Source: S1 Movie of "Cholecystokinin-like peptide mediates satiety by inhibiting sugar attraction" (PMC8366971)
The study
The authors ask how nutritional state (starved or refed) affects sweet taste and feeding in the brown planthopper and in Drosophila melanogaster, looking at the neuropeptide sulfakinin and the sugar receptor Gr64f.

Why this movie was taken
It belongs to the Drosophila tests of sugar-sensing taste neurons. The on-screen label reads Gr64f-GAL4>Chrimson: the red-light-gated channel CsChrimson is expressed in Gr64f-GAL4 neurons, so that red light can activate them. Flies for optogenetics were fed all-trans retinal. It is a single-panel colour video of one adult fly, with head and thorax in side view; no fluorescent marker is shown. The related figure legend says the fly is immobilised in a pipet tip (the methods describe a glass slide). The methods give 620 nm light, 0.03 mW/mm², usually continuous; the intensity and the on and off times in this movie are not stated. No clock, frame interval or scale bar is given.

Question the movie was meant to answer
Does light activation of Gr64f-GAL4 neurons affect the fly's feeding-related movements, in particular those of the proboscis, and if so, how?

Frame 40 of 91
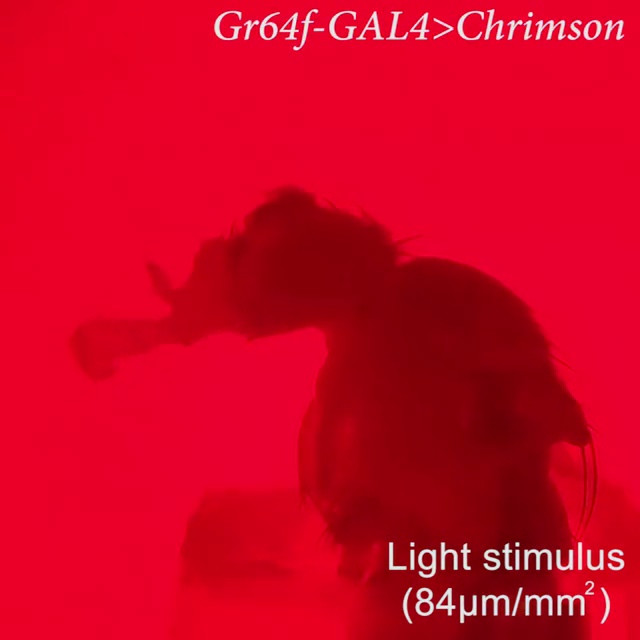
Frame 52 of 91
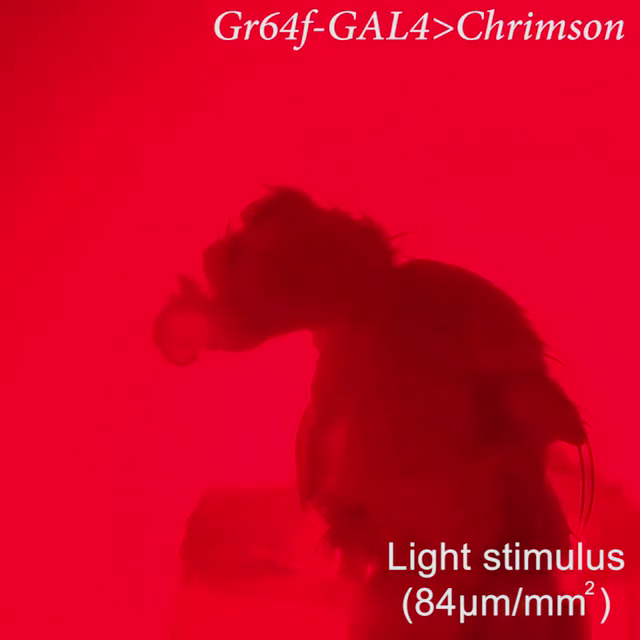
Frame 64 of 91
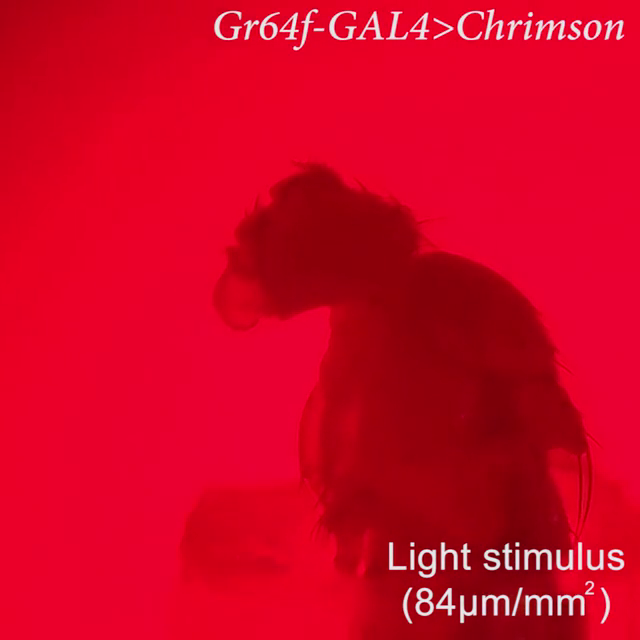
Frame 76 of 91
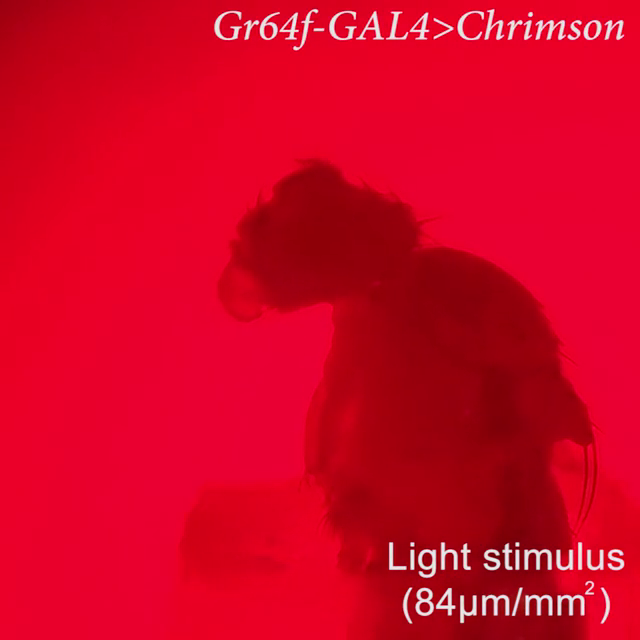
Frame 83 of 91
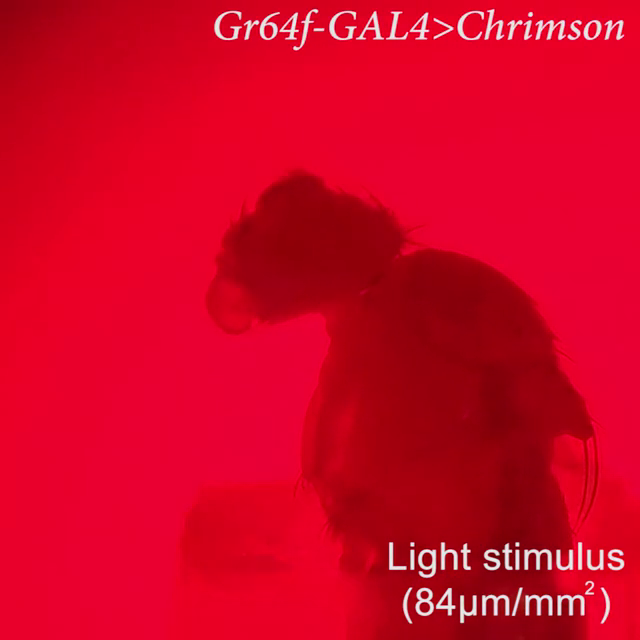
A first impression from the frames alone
The proboscis folds away and stays folded while the sweet neurons are still illuminated. Seen: extension is fast (frames 24-28) and reach peaks around frames 37-38. The proboscis then shortens and is nearly stowed by about frames 57-64, with the light on through frame 83 and no second extension. Light-off at frame 84 changes nothing in the proboscis, so loss of light did not cause the withdrawal. Inference: the drive fades or is cancelled somewhere between channel and muscle, through CsChrimson desensitisation, depolarisation block or spike adaptation in Gr64f neurons, central adaptation, active retraction when no food is met, or muscle fatigue. The background expects light to act on feeding movements but does not explain a single transient response to a long stimulus. Hunger signals or sulfakinin could set how long the extension lasts as well as whether it occurs, but this movie cannot test that.

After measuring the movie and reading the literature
Fly proboscis folds back while light stays on
When red light switches on a fly's sugar-sensing nerve cells, the fly pushes out its mouthparts once and then slowly folds them away again although the light is still shining; one clip of one fly cannot show why.

A fly's proboscis extension is the first act of feeding, and activating sweet taste neurons is enough to trigger it. The movie was made to show that. The first reader noticed what follows: the proboscis folds away although the light is still on.

The cause cannot be tested here. There is one fly, one light period, no control movie, no frame interval and no recording from neurons.

The observation itself is correct in that one fly. Measured from the top of the head to the tip of the labellum, reach is steady before light (169 px, SD 1.3), starts to rise three frames after the light appears, and is 0.93-1.0 of maximum over frames 31-39. It falls to half by frame 44, a tenth by frame 56 and baseline by about frame 64, stays there until light-off, and light-off changes nothing. Frame 35 is a tracking failure during camera adaptation. One correction: the farthest reach at frames 37-38 is the head bending forward; the proboscis was already fully extended at frame 32.

Did the light fade? One patch beside the thorax darkened just during the retraction, but that is the lowered head entering it. Fly-free patches around the head stay flat, while the far left edge and corner dim. The camera adjusts its own exposure, so a small fall cannot be ruled out.

The likeliest reading, about even odds, is one normal extension cycle. Steady red light on Gr5a-GAL4>Chrimson flies gives repeated complete extensions, hence retractions under light, whereas driving motor neurons holds a posture (PMC5315463). A sucrose extension lasts about 0.30 s in control flies (PMC5715132). Against this, our fly did not repeat, and its slow smooth fold also fits a fading drive in the sweet neurons. Strong light makes that plausible: the label reads 84, and Gr64f-driven food interactions fall above 65 uW/mm2 in another assay (PMC6668987).

The source paper uses the movie for sufficiency. Fig 6H, titled 'Dynamics', is two stills at another intensity; Fig 6I is a yes/no score; nothing I read describes the retraction. That hunger might set duration already has a relative in print: odour-evoked extension, which needs sweet neurons, lasts longer in starved flies (PMC12321263).

Verdict: real in 1 of 1 fly, not described in the passages read, mostly expected. Left as new is only the lack of repeat and the slow fold. Timing many flies under steady and pulsed light, with labellar spike recording, would decide.

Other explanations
1. Fading drive in the sweet neurons (CsChrimson desensitisation, spike adaptation, depolarisation block at strong light). For: smooth exponential-like decay and no repeat; the label reads 84, above the 30 uW/mm2 of the Methods and above the last plotted point near 40; in a closed-loop assay Gr64f>CsChrimson interactions fell above 6.5 mW/cm2, i.e. 65 uW/mm2 (PMC6668987). Against: Gr5a>Chrimson gave repeated extensions (PMC5315463), and the closed-loop assay showed neither sensitisation nor adaptation over an hour, though sip-triggered. About 35%. Not separable from the best explanation here.
2. Light at the fly fell. For: left edge and corner dim, and the corner remains dark in white light at frame 91, so illumination geometry changed. Against: fly-free patches around the head, thorax and tip do not dim during frames 39-57. About 6%; auto-exposure prevents full exclusion.
3. Startle or spontaneous extension unrelated to Gr64f. Against: no-GAL4 controls stay near 0 PER at all intensities plotted, none of them as high as 84 (Fig 6I). No same-movie control. About 5%.
4. Muscle fatigue or failing fly. Against: head still moves in frames 52-83 (vertex x 286 to 323 to 300). This does not test proboscis muscles. About 3%.
5. Imaging artefact. Limited to frame 35; the retraction is plain by eye. About 1%.
6. Hunger or sulfakinin sets duration: untested; this fly's feeding state is not given.

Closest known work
Nearest: PMC5315463 (opened at keyword passages). Gr5a-GAL4>Chrimson under red light gives repetitive complete extensions like those to sucrose, with a video I could not view. Same: sweet neurons, Chrimson, retraction during activating light (implied by 'repetitive'). Left as new here: one cycle without repeat and a slow smooth fold, in 1 fly, Gr64f driver.
PMC5715132 (opened): sucrose PER lasts 0.30 s in controls; brief and self-ending, but sugar touch, not steady light.
PMC12321263 (opened): tracked PER duration rises with stimulus concentration and is longer in starved flies; odour-evoked PER that needs sweet neurons. State-dependent duration is therefore already in print.
PMC3384023 (opened): PER habituates across sucrose trials and depends on hunger; receptor adaptation not excluded. Across trials, not within a stimulus.
PMC6668987 (opened): Gr64f>CsChrimson closed loop; no adaptation over an hour, fewer interactions above 6.5 mW/cm2. Sip-triggered, free flies.
PMC9292995 (opened): optogenetic PER scored yes/no within 5 s.
PMC7316511 (opened): repeated extensions towards unreachable sucrose.
PMC4151318 and PMC3943671 could not be opened and may contain closer data.

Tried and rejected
Leftmost-pixel reach: head bending moves it; replaced by vertex-to-tip distance. Dark-head front edge: usable only in red frames, same course. Frame 35: tracking failure, excluded after viewing. The near-thorax patch as a light proxy: rejected because the head enters it. Duplicates and splices: frames 49-50 and 68-69 are near-duplicates, consistent with compression; large jumps occur only at light on and off and during exposure recovery. Inferring seconds: dropped, no clock. My first version said no dimming was visible near the head without mentioning that patch and gave the normal cycle 60%; both are corrected.

